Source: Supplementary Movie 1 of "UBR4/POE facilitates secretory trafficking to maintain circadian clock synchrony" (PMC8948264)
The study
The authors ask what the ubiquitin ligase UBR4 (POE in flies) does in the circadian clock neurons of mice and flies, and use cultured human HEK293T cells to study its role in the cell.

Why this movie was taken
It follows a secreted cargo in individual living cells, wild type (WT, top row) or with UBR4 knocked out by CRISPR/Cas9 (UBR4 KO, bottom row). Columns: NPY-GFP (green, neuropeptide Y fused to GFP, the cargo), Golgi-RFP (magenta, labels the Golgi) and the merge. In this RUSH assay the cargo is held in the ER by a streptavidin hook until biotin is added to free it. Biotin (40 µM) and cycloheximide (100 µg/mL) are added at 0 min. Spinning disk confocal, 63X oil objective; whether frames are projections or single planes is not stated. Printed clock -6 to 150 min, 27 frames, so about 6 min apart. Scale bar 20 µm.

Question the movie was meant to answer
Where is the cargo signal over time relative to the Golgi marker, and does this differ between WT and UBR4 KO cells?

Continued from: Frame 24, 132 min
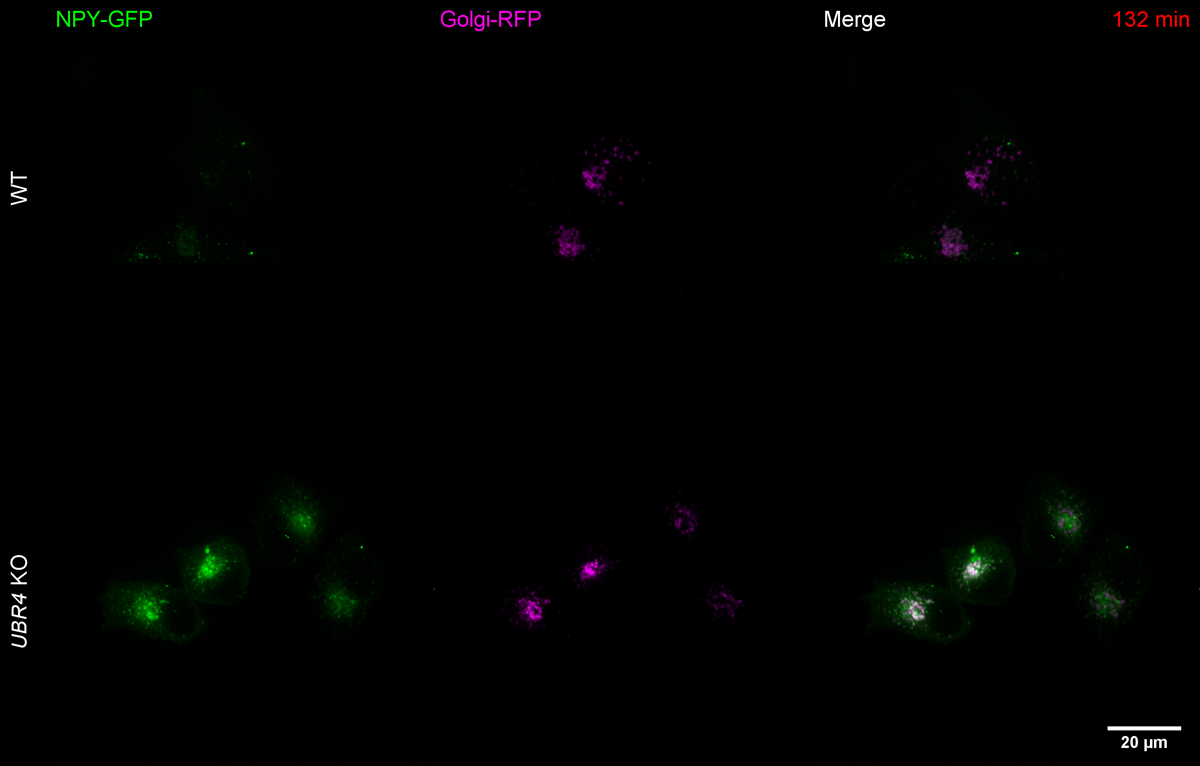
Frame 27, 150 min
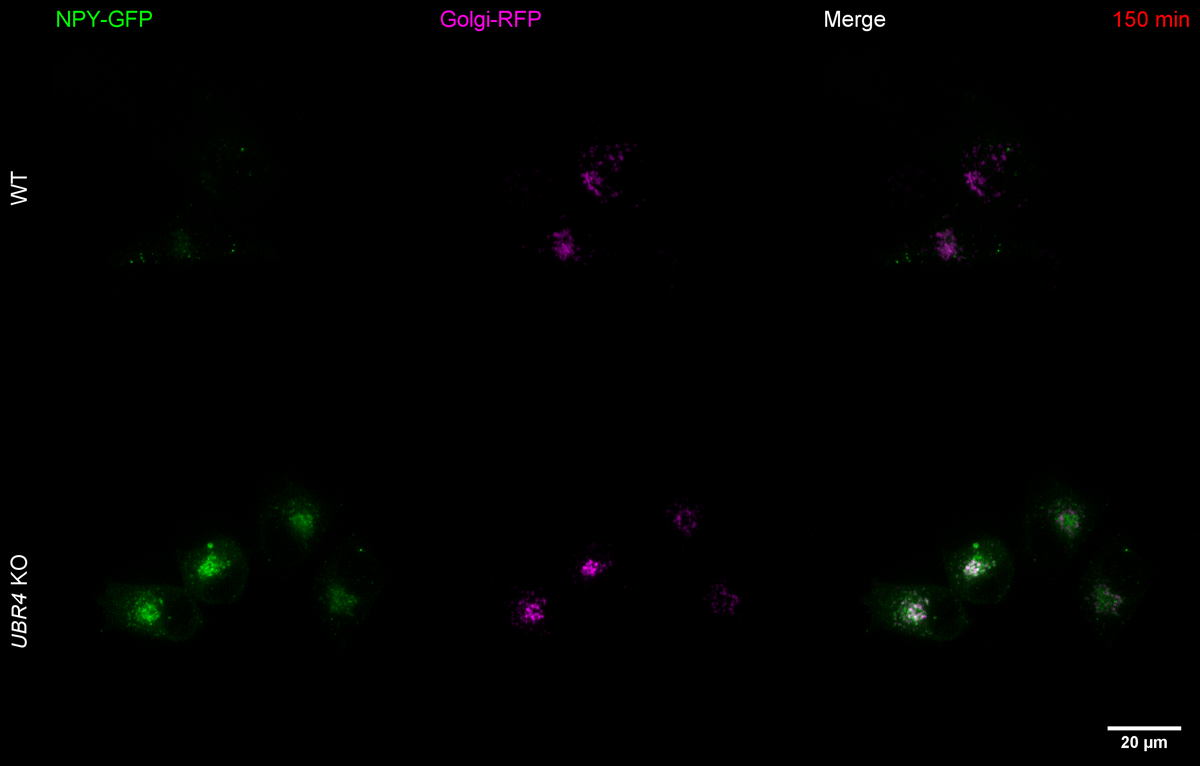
Knockout cells end the movie with cargo still in the Golgi, while WT cells have only traces left. Over these last 18 minutes total knockout NPY-GFP falls by only about 8%, no faster than Golgi-RFP, and stays concentrated over Golgi-RFP in all four cells. Net loss has become too slow to tell from bleaching, and there is no late burst of export. Weak perinuclear and diffuse signal remains, leaving slow Golgi exit and prolonged ER input unseparated.

The rounded body beside the Golgi in the second knockout cell has now lasted about an hour, which favours an aggregate or endolysosome over a carrier about to fuse. In WT, the inward-moving dot in the lower cell's arm continues at a similar slow pace but dims, perhaps through cargo loss, acidification or a focus change. The arm's faint tip now moves much less than the dot, so retraction alone may no longer explain that motion.

Across the movie, cells lacking UBR4 start filling the Golgi about 12 min later and keep cargo there longer, without a complete block. The right-hand knockout cell shows both features despite starting with a WT-like cargo signal. This rests on two WT and four knockout cells, with secretion inferred from lost fluorescence; the movie does not identify UBR4's target.

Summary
Secretory cargo is packaged at ER exit sites, passes through the Golgi and leaves in post-Golgi carriers. Here a streptavidin hook holds NPY-GFP in the ER until biotin frees it, and cycloheximide blocks new synthesis, so one cohort can be followed. At -6 and 0 min, cargo fills the ER and nuclear rims in both genotypes.

WT cells concentrate cargo on Golgi-RFP by 12 to 18 min. From 24 min, dots without Golgi-RFP, probably carriers, spread outward and gather at process tips by 36 min. Golgi cargo is down to about a quarter by 60 min and to traces by 150 min, although the membranes persist.

UBR4 knockout cells still show mainly ER cargo at 18 min. All four switch by 24 min, forming dots and starting to fill the Golgi, which peaks by 30 to 36 min. Golgi cargo then fades slowly, nears a plateau after about 108 min and remains at 150 min. Secretion probably explains much of the earlier loss, but no fusion event is resolved, and the late dimming is no faster than the fading of Golgi-RFP, so bleaching could account for most of it.

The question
NPY-GFP moves from ER to Golgi and then declines in both genotypes, but about 12 min later and more slowly without UBR4. At 18 min WT cargo overlaps Golgi-RFP strongly while knockout cargo is still mostly reticular; at 60 min WT Golgi cargo is weak while knockout Golgi cargo is prominent, and this contrast persists at 108 and 150 min. Golgi-RFP fades equally in both, so bleaching alone does not explain the difference. The movie clearly shows the difference in location over time for these cells. It only partly answers whether UBR4 loss generally causes it: there are two WT and four knockout cells, with unmatched shape, unknown hook levels and no rescue. Two knockout cells start with about 1.7 times the WT cargo signal, and high cargo and hook expression delays release in HeLa cells (PMC12708715); but the right-hand knockout cell starts near the WT level and is still late and retentive. The movie cannot separate slow Golgi exit from prolonged ER input.

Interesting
First, knockout cells send some small dots to their margins from about 42 min but form no clear peripheral carrier cluster like that at WT process tips from 30 to 60 min. Carriers may leave the Golgi too slowly to accumulate, or these compact cells may lack long processes in which to collect them. Confidence is moderate for the difference, low for its cause. Micropatterned cells, carrier tracking and TIRF imaging of fusion would test this.

Second, some knockout cargo enters long-lived bodies: a dot in the right-hand cell, followed from 72 min as it shifts from beside the nucleus to the cell margin, and a rounded body beside the second cell's Golgi, clear from about 90 min. Misrouting to endolysosomes or aggregation is possible, but WT also keeps a dot in its trailing arm from about 60 min that mostly moves inward with the retracting arm. Confidence is low; LAMP1 labelling and a pH-insensitive cargo tag would help.

Third, the lower WT Golgi changes from a stretched ribbon to a compact cluster as its arm shortens, while the upper cell's Golgi spreads. Cell shape may drive this, though cycloheximide could contribute. The change is clear, its cause uncertain; imaging without biotin or cycloheximide, on micropatterns, would separate these.

